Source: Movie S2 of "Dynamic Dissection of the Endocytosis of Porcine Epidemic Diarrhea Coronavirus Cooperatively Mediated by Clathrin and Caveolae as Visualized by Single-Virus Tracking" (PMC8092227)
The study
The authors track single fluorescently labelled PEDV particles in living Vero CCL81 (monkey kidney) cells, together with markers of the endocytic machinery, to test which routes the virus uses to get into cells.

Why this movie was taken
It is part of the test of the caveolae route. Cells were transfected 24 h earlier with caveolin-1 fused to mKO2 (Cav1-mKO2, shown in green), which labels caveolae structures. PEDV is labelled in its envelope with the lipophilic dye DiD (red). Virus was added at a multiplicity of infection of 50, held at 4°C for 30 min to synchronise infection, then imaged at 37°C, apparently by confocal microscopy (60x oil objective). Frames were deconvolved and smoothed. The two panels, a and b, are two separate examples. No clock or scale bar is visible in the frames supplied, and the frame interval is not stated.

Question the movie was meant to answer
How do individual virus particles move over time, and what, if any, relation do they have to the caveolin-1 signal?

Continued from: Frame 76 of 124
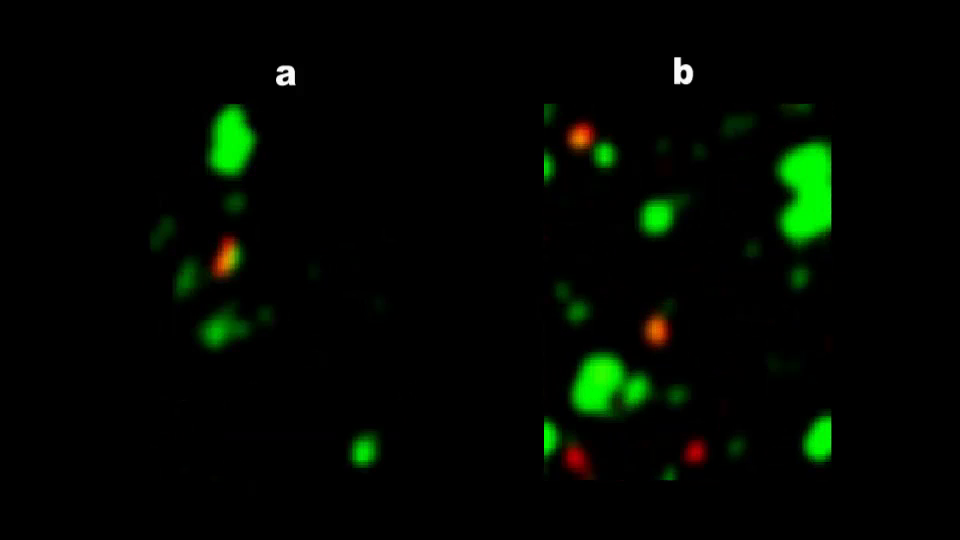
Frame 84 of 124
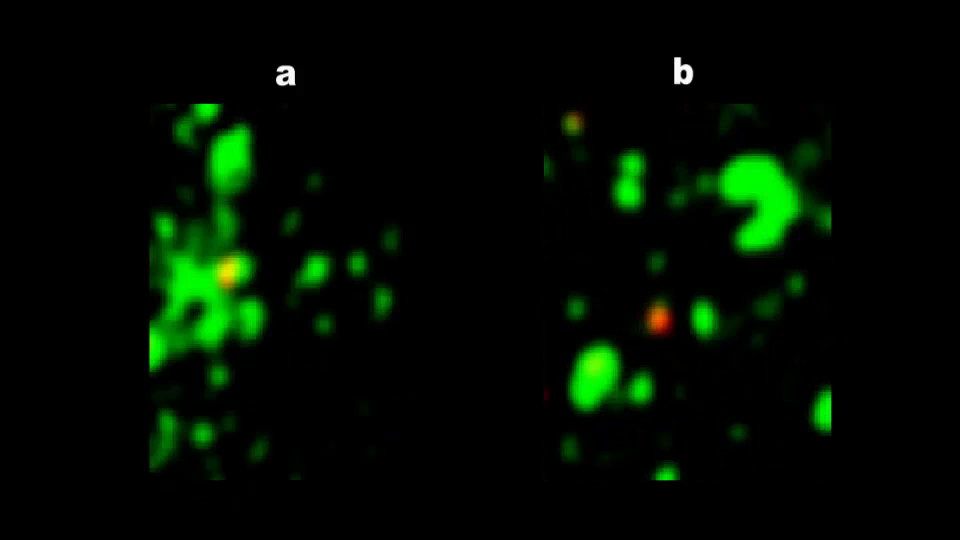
The virion in a and its Cav1 patch stay associated but have not convincingly moved together. The virion shifts by about half its width, which only returns it to the range over which it has jittered from the start. Cav1 first covers it, then lies along one flank with little overlap, so the patch is still loosely placed. Many Cav1 structures, including a ring-shaped cluster touching the virion, then appear abruptly and the field's total Cav1 signal rises about fourfold, while the virion's DiD hardly changes. A focal or display change is likelier than caveolin rushing to the virus, so the strong added overlap could be stacking.

In b, the middle virion keeps its Cav1 through another small shift, so this association outlasts its earlier ones. But the caveolin moves from one end toward the other and weakens, fitting an unstable attachment better than a settled coat. The DiD spot in the large Cav1 body returns, disappears and returns at the same place, as expected of a particle moving slightly in depth. The upper-edge virion loses most of its DiD while a Cav1-free particle appears briefly below; whether they are the same is unclear.

Two small Cav1 bodies meet and stay joined as a dumbbell, perhaps endosomes docking, without a lasting virion.

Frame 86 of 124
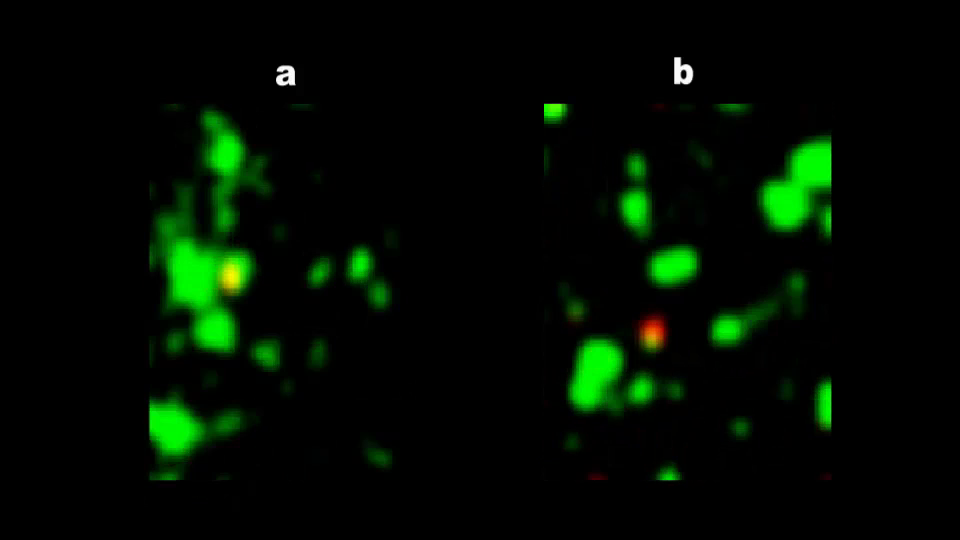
The middle virion in b still carries caveolin-1 through another step of roughly half its width, but the Cav1 now lies at its lower, leading end, where before a fainter fringe lay at the top. A small caveolin structure attached to the virion could swing around like this. So could motion between channel exposures, which would offset the signals along the direction of travel, so this is not evidence of a caveolin coat.

The large Cav1 bodies rearrange without taking virus along. The hooked one gives way to two rounded, touching bodies, an elongated body appears above the virion, and the one beside it moves away trailing a thin Cav1 tail, possibly a membrane tubule under motor pull. The body that held the DiD spot has lost it again. The dumbbell's lobes draw apart and one dims, so that docking was probably loose.

In a, the virion and its flanking Cav1 patch stay together as the neighbouring ring collapses into compact bodies. The patch therefore outlasts the ring, but a large Cav1 body still abuts it in this crowded field, so this only weakly favours attachment over stacking.

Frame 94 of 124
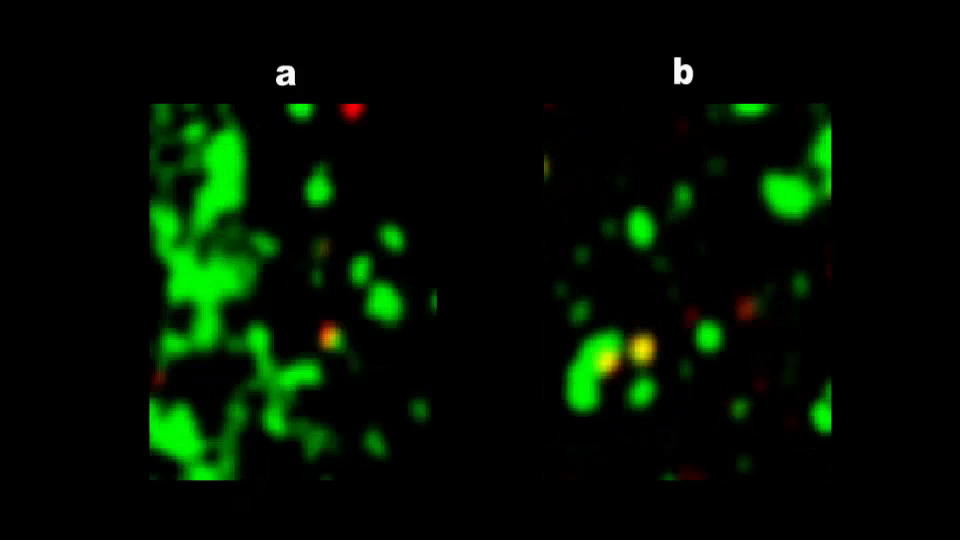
The virion in a has broken away from its long-held site with caveolin-1 still on it, the best evidence for co-transport of a followed virion so far. It shifts only slightly at first, then moves about its own width clear of the large Cav1 neighbour, with a faint Cav1 strand behind it, and then jumps about three widths. Cav1 stays on the flank away from the neighbour, as before the move; that is also the leading side in the jump, so exposure offset could account for its position there, but not for its earlier one. A caveolin-bearing vesicle released from a tether, perhaps onto microtubules, would fit. Identity across the jump is probable rather than certain, because a faint mixed spot also appears nearby.

In b, the middle virion's caveolin-1 more than doubles and reaches its highest level so far. The virion shifts by about half its width as Cav1 spreads from one end across it; DiD dims, then recovers with Cav1 fully coincident, making shared membrane more plausible. The large body divides, then rejoins into a crescent, where bright DiD reappears at the inner edge, on the side that held DiD before. Cav1-free DiD particles appear briefly in both panels, arguing against general channel overlap.

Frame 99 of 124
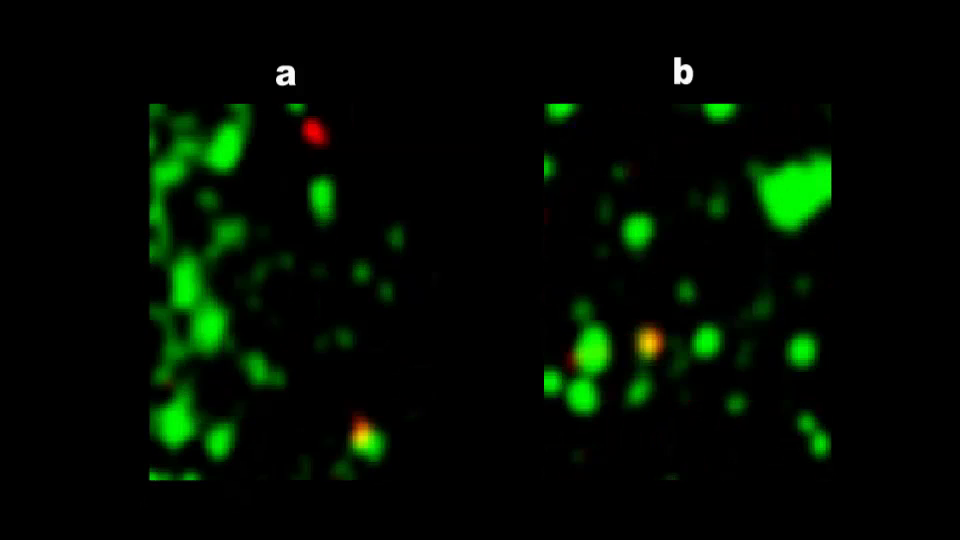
The virion in a is still associated with caveolin-1, but its last long move is weaker evidence for co-transport than it first appears. It shifts down by one to two widths, partly back toward the main Cav1 network, with a broader, triangular Cav1 patch on the same side as before. As that side now trails the move slightly, exposure offset is a poor explanation, and the step supports a shared carrier. In the next image a virion-Cav1 pair appears more than three widths away, where a separate Cav1 body had been sitting. The virion may have been delivered to that body, carrying its patch or shedding it, or this may be another virion. The surrounding Cav1 network thins at the same moment, so a focal shift could contribute. A bright particle moving in from the upper edge carries no Cav1.

In b, the middle virion keeps its Cav1 through small shifts, strengthening the case for shared membrane, though the signal has begun to fall from its peak. DiD in the crescent's upper lobe first strengthens and spreads inward, then largely fades, leaving a faint spot on the opposite edge, as the crescent separates into two bodies. Uptake there remains unproven.

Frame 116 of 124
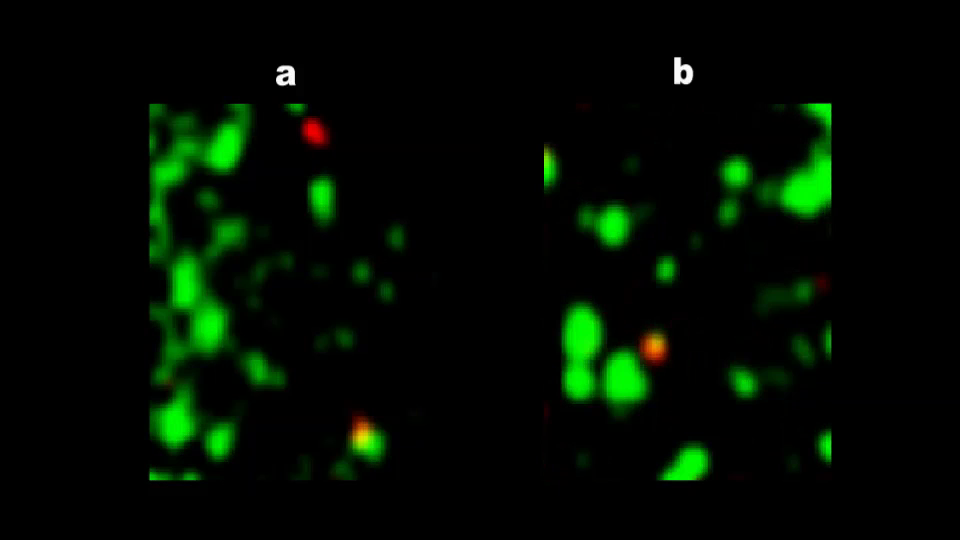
The middle virion in b keeps caveolin-1 throughout, making this its longest association, but the amount is declining. DiD stays bright through small shifts while Cav1 moves from one flank to cover the virion more evenly, weakens, recovers briefly, and ends toward its upper side at about half its earlier peak. Steady DiD means that loss of focus does not explain the fall. A small caveolin structure sharing or attached to the virus-bearing membrane and slowly losing caveolin fits better than a stable coat, and the virion still makes no long run.

A rounded Cav1 body passes below the virion without dragging it. A larger body then appears against the virion's lower side, where a small Cav1 neighbour had been; whether the two joined or another body came into focus cannot be told. This is a new contact, not delivery. DiD in the larger left-hand body comes and goes. Near the right, two Cav1 bodies gain DiD together with faint Cav1-free spots, then lose it, suggesting a focal shift. DiD also flashes repeatedly with Cav1 at the right edge.

Every structure in a is motionless, so that clip has probably ended on a held frame; its persistent virus-Cav1 overlap adds no evidence of stable association.

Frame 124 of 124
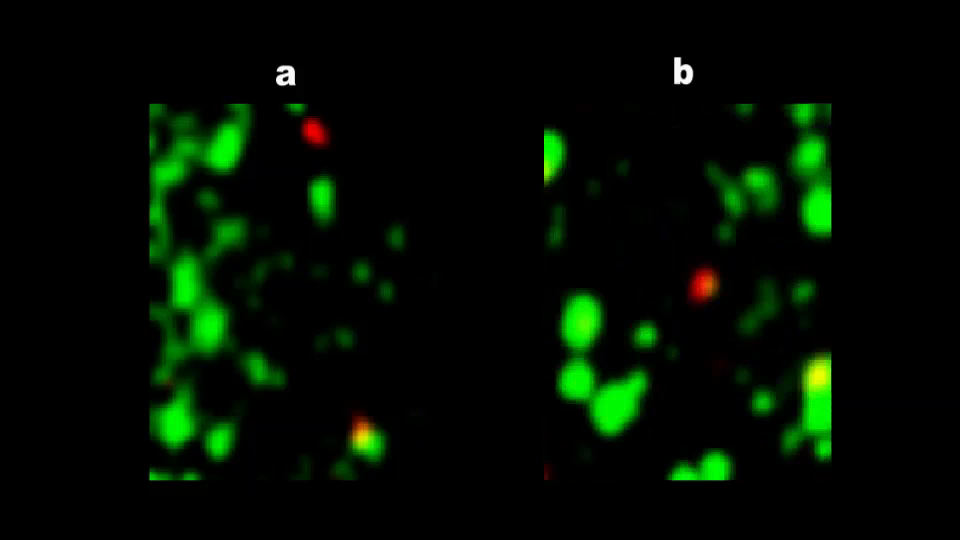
The middle virion in b finally makes a long move, after losing most of its caveolin-1. It stays almost still at first while its Cav1 weakens, then moves about three of its own widths up and away from the large Cav1 cluster. Only faint Cav1 remains on its right flank, about a fifth of the peak and no stronger than in its early chance encounters, while DiD stays bright. A tether may have released a virus-bearing vesicle onto a microtubule after caveolin was shed; equally, the virion may have left the caveolin structure without uptake. The remaining trace is too weak to show co-transport: it lies partly toward the direction of travel, as exposure offset could produce, and the virion's identity across the jump is probable rather than certain.

The large body touching the virion draws back and stays behind, confirming mere contact. A small Cav1 spot moves the opposite way.

At the right edge, where DiD had flashed before, a Cav1 body now carries a strong DiD spot that remains as the body rearranges. This is an uptake candidate, but too near the edge to test shared movement. DiD with a small upper Cav1 structure is brief. Clip a stays held.

Overall, lasting virus-caveolin associations are few, and internalisation is not directly shown.

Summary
Caveolin-1 helps form plasma-membrane pits, some of which bud off. After warming, PEDV bound in the cold could enter through them, in which case virion and Cav1-mKO2 should meet, stay together and travel together. No interval is given, so times are frame numbers; each image is held for two or three frames, leaving about 50 distinct images in b and 40 in a.

Early on, virions and caveolin-1 mostly moved independently. The main virion in a and the middle one in b stayed nearly still, probably tethered, while Cav1 bodies reshaped and passed. Contacts of the followed virions in b (frames 14-49) ended without visible capture. Another DiD particle lay inside a Cav1 body, with gaps, from about frame 51 to 84, shifted with it at frames 51-54, and may have ridden in it since about frame 36.

Longer associations came later. In a, caveolin-1 touched the virion by frame 51, formed a patch by frame 56, and moved with it around frames 89-96. In b, the middle virion gained caveolin-1 around frames 69-71; the signal more than doubled to a peak at 91-94, then fell to about a fifth of it as the virion made a long move by frame 124. Clip a is static from frame 99.

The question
Partly. Single virions mostly linger almost in place, then make occasional abrupt moves. Their relation to caveolin-1 ranges from none (a, frames 1-49), through brief contacts (b, 14-49), to a few lasting associations (a, frames 51-99; b, frames 69-121). Shared displacement in a at frames 89-96, and of the DiD-bearing Cav1 body in b, supports co-transport and so is compatible with a caveolar route. It does not prove entry: neither the cell surface nor depth is visible, no pinching-off is seen, and identity across the jumps is only probable. Gain and loss of caveolin-1 is not enough either: in another clip of this study, labelled abortive caveolar endocytosis, a virion carries Cav1 for about 17 images, loses it and stays in place. Two selected examples with overexpressed caveolin-1 cannot show how common this route is, or whether infection needs it.

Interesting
1. Both followed virions gained caveolin-1 while nearly still and made long moves only later, one with its Cav1 and one after losing most of it. Caveolin-1 might gather at a tethered virus before release onto microtubules; PEDV tracking in porcine intestinal cells also describes Cav1 recruitment during a restricted binding stage, then directed movement (PMC12233901). Low to moderate confidence, from two virions. Test with fast 3D tracking, nocodazole, dynamin inhibition and a pH-sensitive or surface-quenchable viral label.

2. Caveolin-1 often lay on one flank of the virion and shifted around it, and in b rose and fell while DiD mostly stayed bright. This suggests an attached, changing caveolar patch, or a mixed endosome, more than a uniform coat. Moderate confidence in the pattern, low in its cause, since exposure offset could contribute. Test with simultaneous two-channel imaging, cavin-1 labelling and correlative electron microscopy.

3. Large Cav1 bodies formed bridges, tails and apparent splits (frames 11, 39, 86), and some held DiD (frames 39-84, 94-96, 121-124). They may be caveolin-loaded endosomes receiving virus from several routes, or partly products of tagging, since fluorescent tags promote aggregation of overexpressed Cav1 (PMC4440517). Moderate confidence that they are not single caveolae; low that they receive virus. Test with Rab5 and LAMP1 markers in cells with endogenously tagged caveolin-1.

